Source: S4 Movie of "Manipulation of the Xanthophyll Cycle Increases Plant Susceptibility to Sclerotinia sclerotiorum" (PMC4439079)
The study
The authors use chlorophyll fluorescence imaging of Arabidopsis leaves to ask whether this necrotrophic fungus, which secretes oxalate and acidifies host tissue, affects non-photochemical quenching (NPQ, a measure of absorbed light energy released as heat), and whether this matters for defence.

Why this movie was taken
It tests ambient pH without the fungus. Detached leaves were syringe-infiltrated with 10 mM potassium oxalate (KOX) adjusted with HCl to pH 7.0 (left leaf) or pH 3.0 (right leaf). An Imaging-PAM fluorometer calculates NPQ from chlorophyll fluorescence, with no added dye. False colour runs from black (zero) to purple (one); elsewhere the paper displays NPQ divided by 4, probably also here. Actinic light is probably the paper's default low light (133 µmol photons per square metre per second); it is switched off at 4 min (240 s), and darkness follows. The printed clock runs from 20 s to 370 s. No scale bar is given.

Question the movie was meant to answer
Does the pH of the infiltrated oxalate solution affect NPQ during illumination and after the light goes off, and if so, where and when?

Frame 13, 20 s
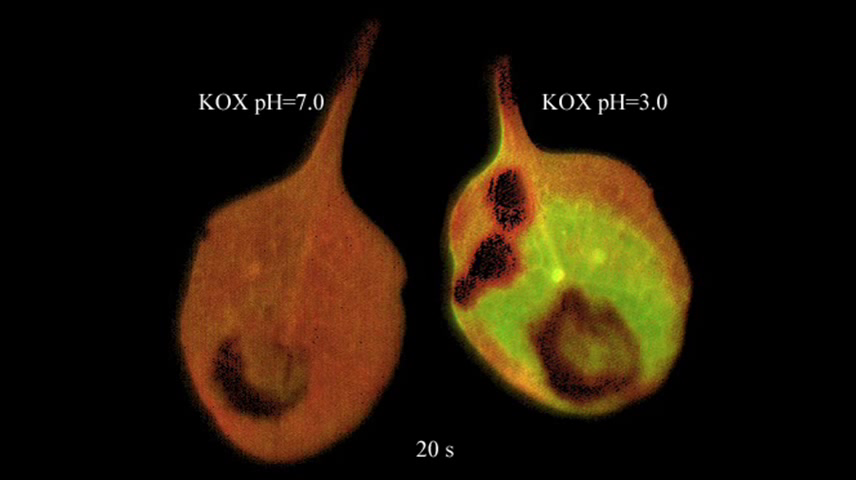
Mesophyll chloroplasts in these two detached leaves have just begun adjusting to light. Electron transport pumps protons into the thylakoid lumen, and lumen acidification protonates PsbS and activates violaxanthin de-epoxidase, which makes zeaxanthin. Together these switch photosystem II antennae toward releasing energy as heat, measured here as NPQ. In darkness the gradient collapses and the PsbS-dependent part normally relaxes within 1 to 3 min, while zeaxanthin is converted back more slowly (PMC5727089). The experiment asks whether acid outside the cells, with oxalate present in both leaves, disturbs this control.

Both leaves read near zero at 0 s. That is the reference from which NPQ is counted, so any quenching already present after infiltration is hidden. At 20 s the pH 7.0 leaf has low, nearly uniform NPQ. The pH 3.0 leaf already shows clearly higher NPQ across much of the central blade and along part of the margin, while other marginal tissue resembles the pH 7.0 leaf, perhaps because less solution reached it. So early a rise probably reflects mainly PsbS-dependent quenching, since zeaxanthin usually takes minutes to build up. Acid entering the cells may add to lumen acidification or slow the use of the proton gradient, but neither is measured here.

Both leaves also contain near-zero areas: a crescent near the tip at pH 7.0, and a ring plus two lateral patches at pH 3.0. The curved shapes suggest syringe pressure damage; the lateral patches could instead be acid-injured tissue.

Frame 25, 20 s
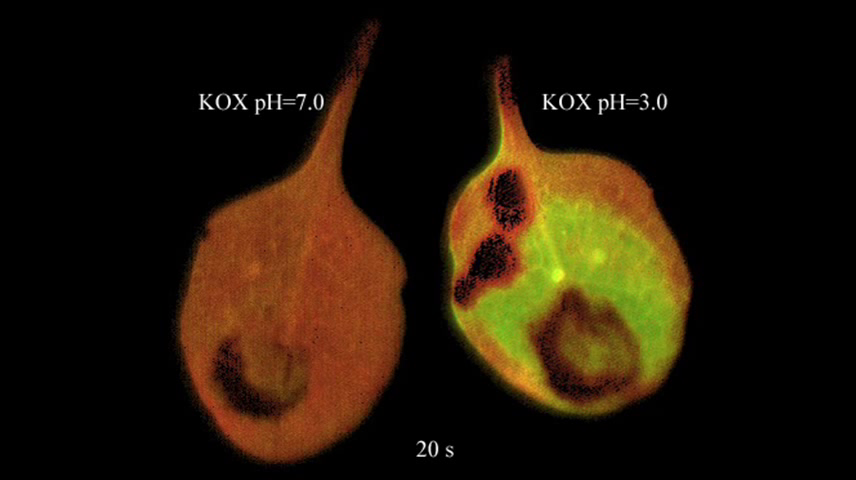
Neither leaf has visibly changed, because the clock still reads 20 s and this is the same NPQ measurement held on screen. NPQ is calculated only when a saturating flash briefly closes the photosystem II centres, so the stillness does not mean that quenching has paused or reached a steady state in the chloroplasts. The higher NPQ in the central blade at pH 3.0 therefore remains a single early reading, and the next flash will be the first test of whether it is still rising or already fading.

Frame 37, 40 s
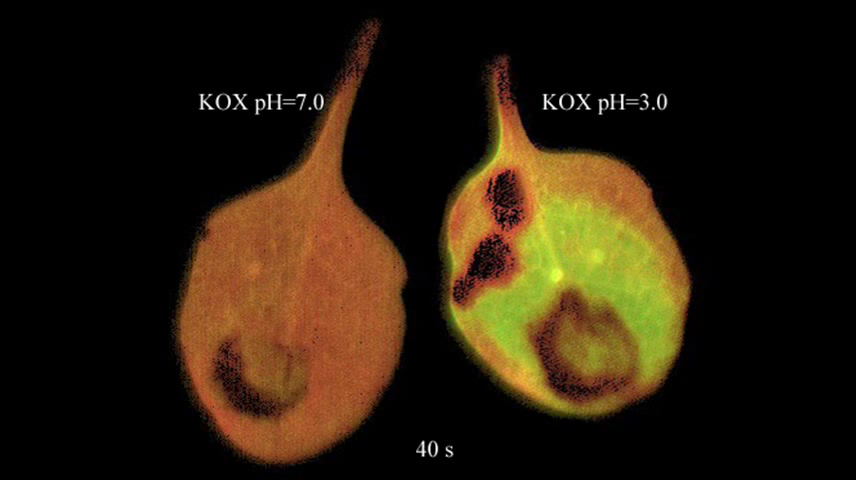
Neither leaf gives a trustworthy new NPQ response at 40 s. This picture matches the 20 s reading almost speckle for speckle, including the zero readings inside the lateral patches at pH 3.0, and differs mainly in being paler. Two separate flashes should scatter those zeros differently, so this is probably the 20 s reading shown again, and the slight brightening cannot be read as chloroplasts adding heat dissipation.

A real rise would be expected by now. In the infected leaf that this study filmed at low light, healthy tissue climbs clearly between 20 and 40 s, as electron transport acidifies the lumen before the Calvin cycle is fully active and using the ATP whose synthesis lets protons back out. Whether these two leaves did the same, or whether the central blade at pH 3.0 had already levelled off, stays open until the next reading.

The higher NPQ in that central blade, its sharp boundary with marginal tissue, and the near-zero crescent, ring and patches therefore still rest on one measurement.

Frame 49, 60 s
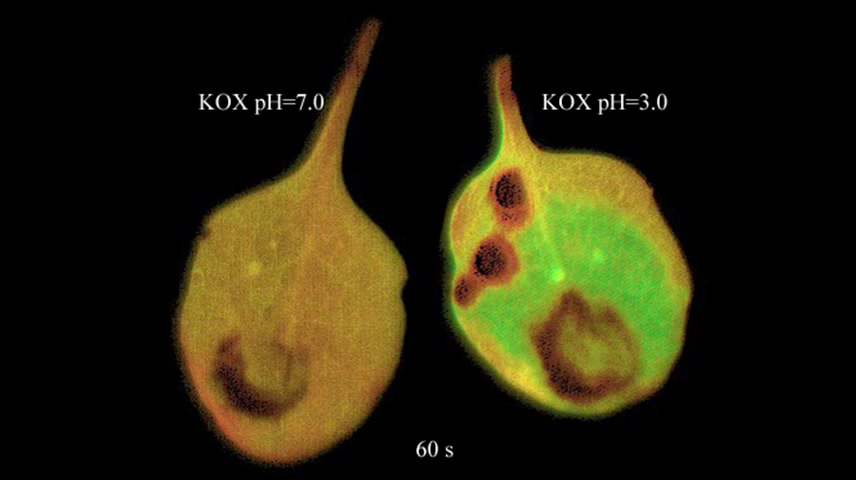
Chloroplasts in both leaves are now clearly building up heat dissipation. NPQ rises across the pH 7.0 blade, the pH 3.0 margin and the pH 3.0 central blade, so quenching in the acid-infiltrated cells was not complete at 20 s. Because the 40 s picture probably repeated the 20 s reading, the gain may have taken up to 40 s. Lumen acidification is probably still outpacing proton return through ATP synthase while the Calvin cycle activates, with PsbS responding and early zeaxanthin perhaps starting to add. Because tissue at both pH values climbs, light drives the rise; acid infiltration goes with a higher level rather than being needed for induction. The sharp central boundary barely moves, as expected if the cells' local exposure to acid was set before illumination.

The lateral patches at pH 3.0 now have smaller near-zero cores, and their rims show low NPQ. Chloroplasts in those rims are therefore delayed or weakened rather than all inactive. The ring and the pH 7.0 crescent still lag well behind their surroundings.

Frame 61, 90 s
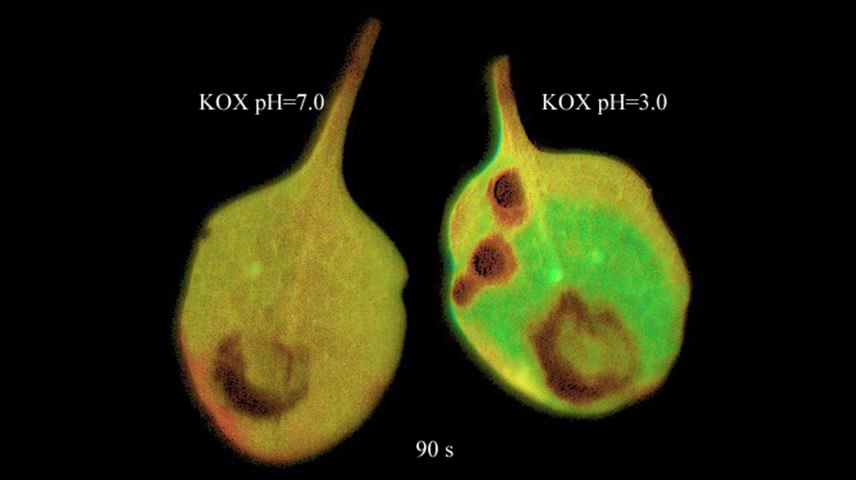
Mesophyll chloroplasts keep strengthening heat dissipation at both pH values, in a modest further step over these 30 s. NPQ rises across most of the pH 7.0 blade, which now resembles the margin of the pH 3.0 leaf, while the acid-infiltrated central blade edges higher and keeps its clear lead. The lumen has therefore probably stayed acidic enough to hold PsbS active, and zeaxanthin may be starting to contribute, though NPQ alone cannot separate the two.

Induction at pH 7.0 is becoming less uniform: tissue along the midrib and especially the margin beside the crescent lags, perhaps because electron transport there is weaker or the proton gradient leakier. At pH 3.0 the near-zero cores of the lateral patches shrink again, so more of their chloroplasts show some quenching, but the patches and ring remain far behind. The central boundary still holds, arguing against acid spreading quickly. The very high NPQ along the petiole-side edge may reflect slight leaf movement.

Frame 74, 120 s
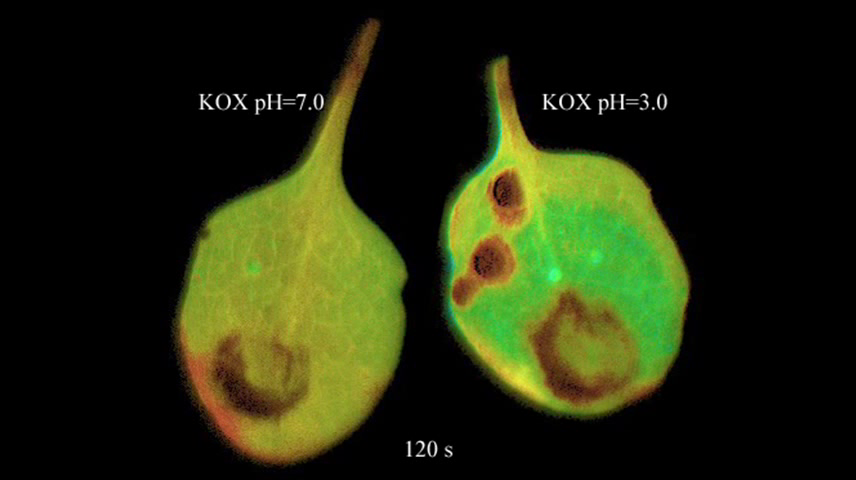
Mesophyll chloroplasts are still adding heat dissipation at two minutes. NPQ rises again across the pH 7.0 blade and the pH 3.0 margin, and more modestly in the acid-infiltrated central blade, which keeps its lead. At low or moderate light NPQ can peak early and then fall as the Calvin cycle draws on ATP and drains the proton gradient: in the infected leaf this study filmed at low light, healthy tissue peaks at 60 s and has fallen by 90 s. The main blade of neither leaf falls here, so proton use may still be limited, perhaps because infiltrated liquid slows CO2 supply. Growing zeaxanthin could also explain the continued climb. One marginal strip toward the tip at pH 3.0 has stopped rising and may have slipped slightly.

A fine vein network now stands out in the pH 7.0 leaf, because tissue over the midrib and smaller veins lags behind the mesophyll between them, probably reflecting different chloroplast content or electron transport.

The smallest lateral patch at pH 3.0 has almost lost its near-zero core, but all the patches, the ring and the pH 7.0 crescent with its adjoining margin remain weakly quenched. The central boundary stays put.

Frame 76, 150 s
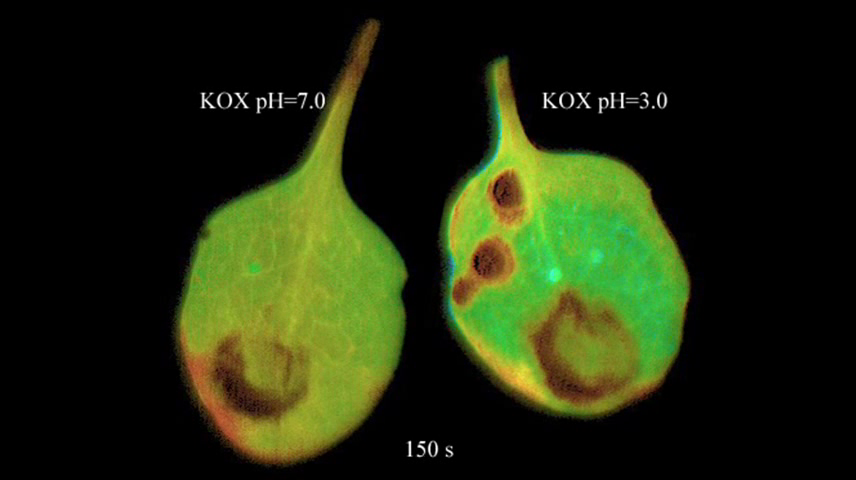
Chloroplasts are still building heat dissipation at 150 s in most tissue, and those that began lower now gain most. At pH 7.0, NPQ rises most in mesophyll of the petiole-side half and less toward the tip, so a gradient emerges along the blade and the midrib stands out as a narrow lagging strip. Base and tip tissue probably differ in age, infiltration or CO2 supply, all of which could alter how fast protons leave the lumen. The petiole-side margin at pH 3.0 gains as much, whereas the central blade gains only slightly, mainly in scattered spots, so the gap narrows without closing. The acid-exposed cells may be nearing the quenching this light can support, while slower zeaxanthin build-up could explain continued gains elsewhere.

The marginal strip toward the tip of the pH 3.0 leaf clearly loses NPQ, to well below its own 90 s level. Those chloroplasts are relaxing in the light, probably because their Calvin cycle now draws on ATP and drains the proton gradient, as healthy tissue does in this study's infected leaf at low light. The ring, lateral patches and pH 7.0 crescent barely recover, and the central boundary again stays put.

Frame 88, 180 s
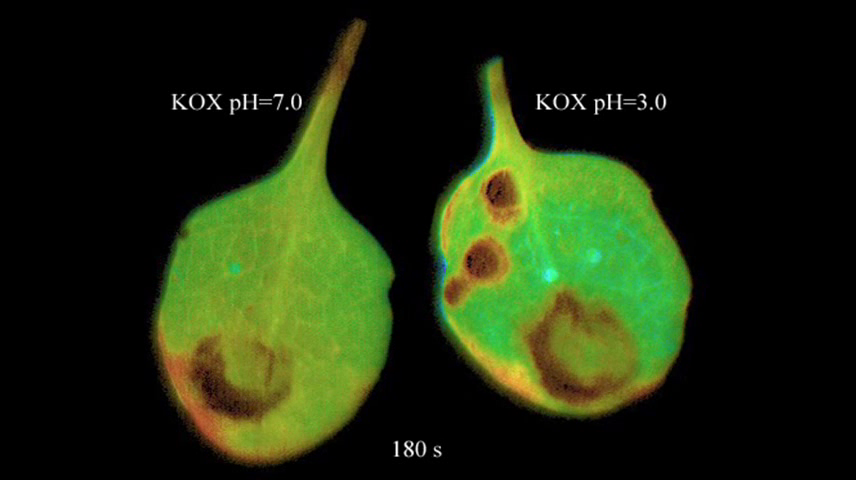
Chloroplasts continue to add heat dissipation at three minutes, and tissue that had lagged is now catching up. NPQ climbs clearly through the petiole-side half of the pH 7.0 blade and the petiole-side margin of the pH 3.0 leaf, while the acid-infiltrated central blade gains little. The central boundary is softening because its surroundings rise, not because it moves. This fits acid-exposed cells nearing the quenching this light can sustain, while a slower process, perhaps zeaxanthin build-up, still adds quenching elsewhere. Acid infiltration thus goes with an earlier rise as well as a still higher level.

At pH 7.0, tissue toward the tip also gains but stays behind a fairly distinct edge running from the crescent to the margin. That looks less like my suggested gradual age difference and more like a limit of infiltration, though this is a guess. The tip-side marginal strip at pH 3.0 stays low and slips a little further, so its loss at 150 s was no single stray reading: those chloroplasts have relaxed part of their quenching in the light. The ring, lateral patches and crescent barely change, consistent with lasting injury.

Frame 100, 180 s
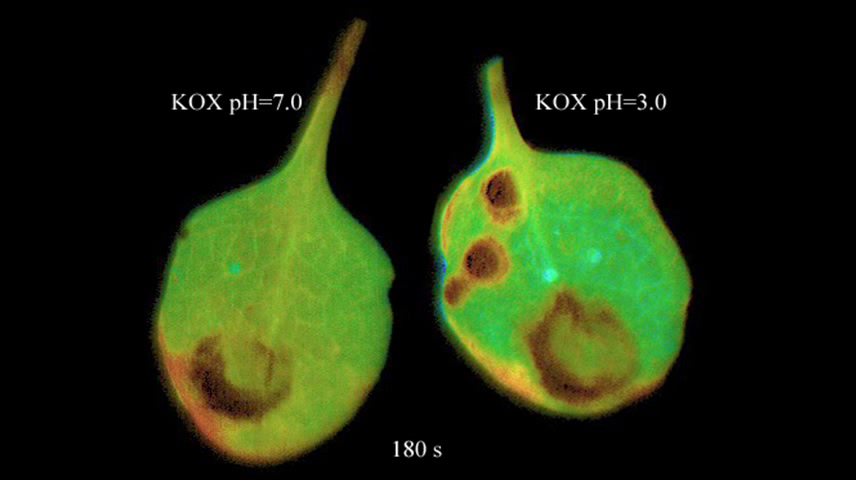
Chloroplasts in neither leaf show a new response, because the clock still reads 180 s and the same NPQ measurement is being held. The stillness therefore cannot show whether the acid-infiltrated central blade has truly levelled off or whether the pH 7.0 tissue is still catching up.

The held reading does show that mesophyll enclosed by the ring at pH 3.0 and by the crescent at pH 7.0 has moderate NPQ, well above the near-zero bands around it. Those enclosed cells can evidently still build heat dissipation, so any injury is concentrated under the curved bands. That favours pressure from the syringe rim, which occurs at both pH values, over acid damage as the cause of these two marks. The lateral patches at pH 3.0, which are low through their centres, remain unexplained.

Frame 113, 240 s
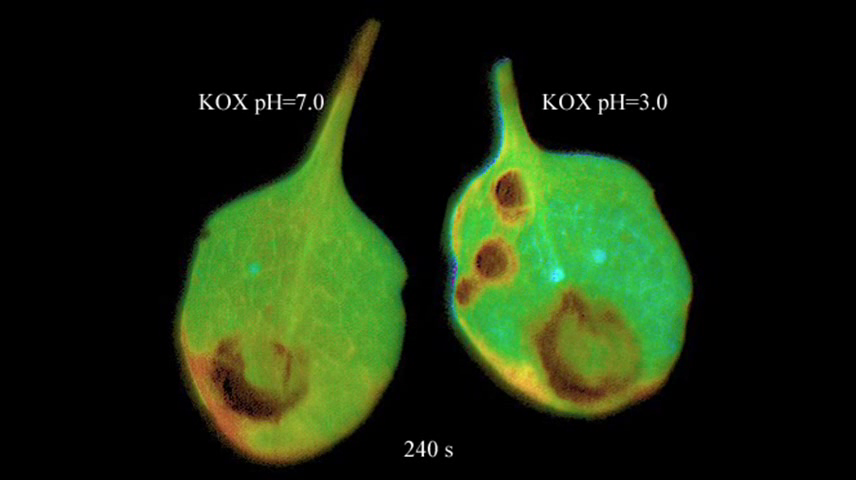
Heat dissipation in much of both leaves is approaching a steady level as the light period ends. Over this full minute, which includes a 210 s reading, NPQ gains only slightly in the petiole-side half of the pH 7.0 blade and across the acid-infiltrated central blade, far less than during the first minutes. Lumen acidification is probably now nearly balanced by proton return through ATP synthase, with slow zeaxanthin build-up perhaps supplying the remaining gain.

At pH 3.0, petiole-side tissue is still climbing and comes closer to the central blade. The marginal strip toward the tip recovers slightly but remains below the level it had reached at 90 s, so its chloroplasts really did relax part of their quenching in the light; they were not merely slow. The pH 3.0 leaf still keeps a higher level overall, while the ring, crescent and lateral patches stay far behind.

That strip is the exception: the main blade of neither leaf falls in the light. Darkness will now test how much of each leaf's quenching depends on the proton gradient and how much outlasts it.

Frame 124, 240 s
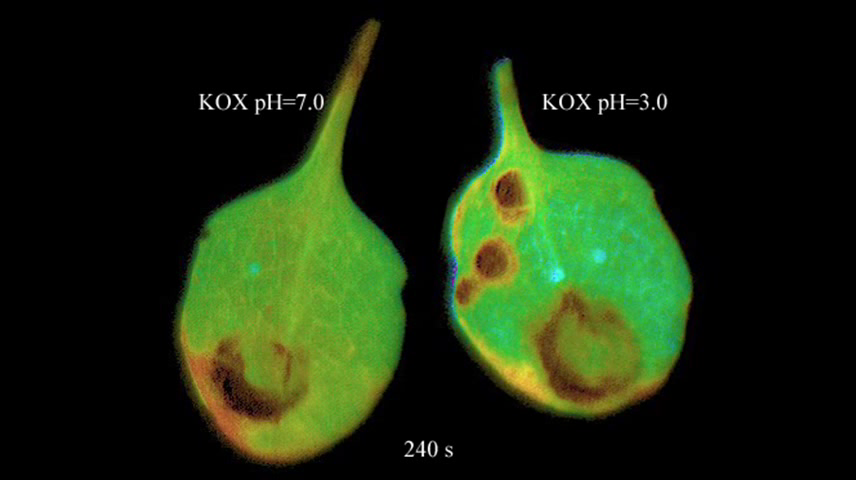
Chloroplasts in neither leaf show a new response, because the clock still reads 240 s and the last reading of the light period is being held. The stillness does not establish a steady state, and no dark relaxation has been sampled yet.

This held reading is the baseline for darkness: mesophyll across most of the pH 3.0 blade starts with more heat dissipation than the pH 7.0 blade, although both have built substantial NPQ. If the extra quenching at pH 3.0 depends only on the light-driven proton gradient, it should collapse soon after the light goes off. If acid keeps the lumen or PsbS protonated, or if more zeaxanthin has accumulated, it should outlast that at pH 7.0.

The lateral patches at pH 3.0 still grade from near-zero cores through weakly quenched rims to healthy-looking mesophyll, which suits local injury that weakens outward, whether caused by pressure or by acid.

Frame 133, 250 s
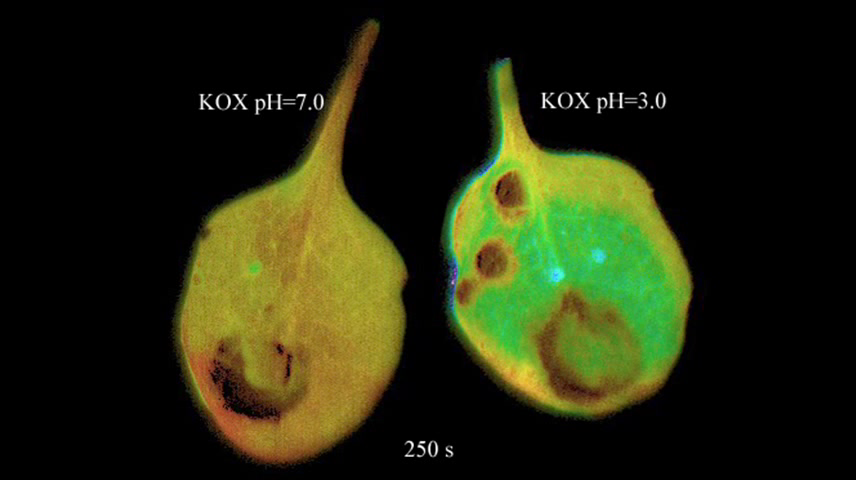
Darkness splits the tissue within 10 s. Most pH 7.0 mesophyll loses a large share of its heat dissipation, as does the petiole-side margin of the pH 3.0 leaf, whereas the acid-infiltrated central blade keeps most of its NPQ. Without electron transport, protons normally leave the lumen through ATP synthase and PsbS switches off; the drop at pH 7.0 fits that. Cells in the central blade instead probably keep PsbS active because acid entering them holds the lumen acidic, or rely on zeaxanthin or another slowly reversing form of quenching. Ten seconds cannot separate these.

The central boundary reappears almost where it lay early in the light, so retention follows the probable zone of acid infiltration rather than the whole leaf. The petiole-to-tip difference at pH 7.0 shrinks by about half without vanishing, so much of the late gain there needed the proton gradient, though zeaxanthin may have amplified it. The ring itself changes little, but mesophyll enclosed by it rises slightly, as do the rims of the lateral patches: quenching there does not depend on the light. This study's infected leaf shows a similar small dark rise in its lesion.

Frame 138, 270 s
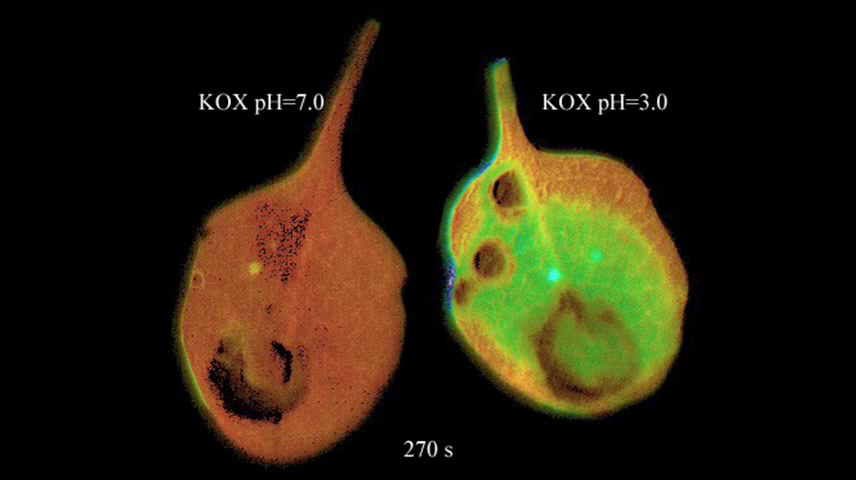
Proton-gradient-dependent quenching is now switching off through nearly all pH 7.0 mesophyll. NPQ falls sharply again to a low, almost uniform level, with scattered zero readings beside the midrib near the petiole. So full a loss within 30 s of darkness indicates mainly PsbS-dependent quenching; any zeaxanthin formed there is not enough to sustain it. Tissue within and beside the crescent keeps slightly more NPQ than its surroundings, perhaps because injury slows relaxation, although a streak inside it falls to zero.

At pH 3.0, the petiole-side margin relaxes to a low level too. The acid-infiltrated central blade, which had held at 10 s, now also declines clearly, but from so high a level that it keeps far more NPQ than any pH 7.0 tissue. Its relaxation is thus delayed rather than absent. Its outer rim loses more than its core, leaving a graded border. That fits a graded acid dose, with the most exposed chloroplasts probably holding their lumen acidic longest, although more zeaxanthin or another slowly reversing quenching could look the same. Mesophyll enclosed by the ring keeps its NPQ almost unchanged, so those cells appear to share the acid effect despite the injured band around them.

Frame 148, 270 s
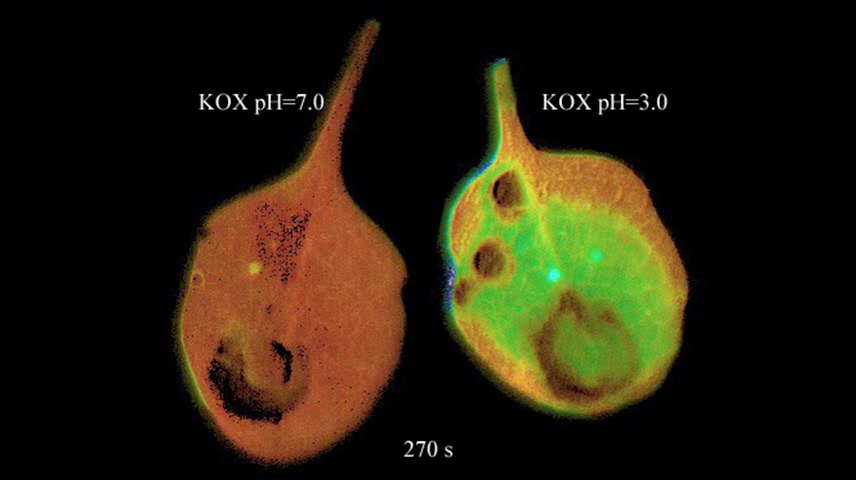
Chloroplasts in neither leaf show further relaxation, because the clock still reads 270 s and the same dark reading is being held. It cannot show whether the acid-infiltrated central blade is still slowly losing heat dissipation or has reached a stable remainder.

The held reading does show that, at pH 3.0, tissue along the petiole-side midrib keeps less NPQ than the mesophyll flanking it. Dense vein tissue has little air space for infiltrated liquid to fill, so its chloroplasts may have received less acid. Less quenching built in the light explains little of this, because at 240 s the midrib tissue lay close to its flanks; it has mainly relaxed faster.

The zero readings beside the pH 7.0 midrib mean that maximal fluorescence there has returned to its starting reference, or slightly beyond it. Those cells therefore retain no measurable quenching, which need not mean they are injured. Later dark readings will test whether quenching in the central blade merely relaxes more slowly or persists.

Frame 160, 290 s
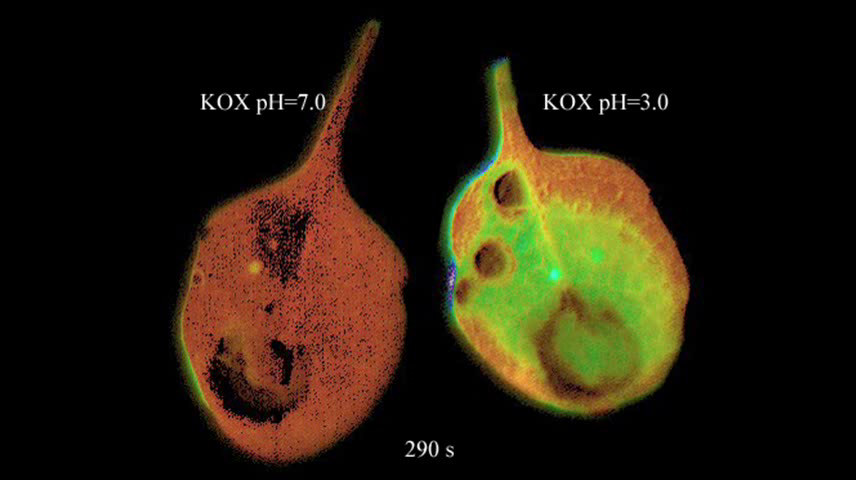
Mesophyll at pH 7.0 has now lost almost all its measurable heat dissipation, 50 s into darkness. Zero readings spread from beside the midrib across the blade and into the petiole base, while the remaining tissue sinks slightly lower. This is a small final step after the steep early loss, as expected once the lumen has lost its protons and PsbS has switched off. So close to zero, measurement noise probably scatters the zeros, so the speckles need not mark different cells.

At pH 3.0, the central blade is still relaxing, but more slowly than before. NPQ falls across it on both sides of the midrib, including below the lateral patches. Mesophyll between the upper patches and the petiole-side midrib loses less, and that inside the ring hardly any. Retention is therefore partly delayed relaxation. Zeaxanthin is usually converted back over many minutes, so its removal alone is unlikely to explain this decline. More probably, PsbS-dependent quenching is fading slowly because acid keeps the lumen protonated longer, or because zeaxanthin slows its release.

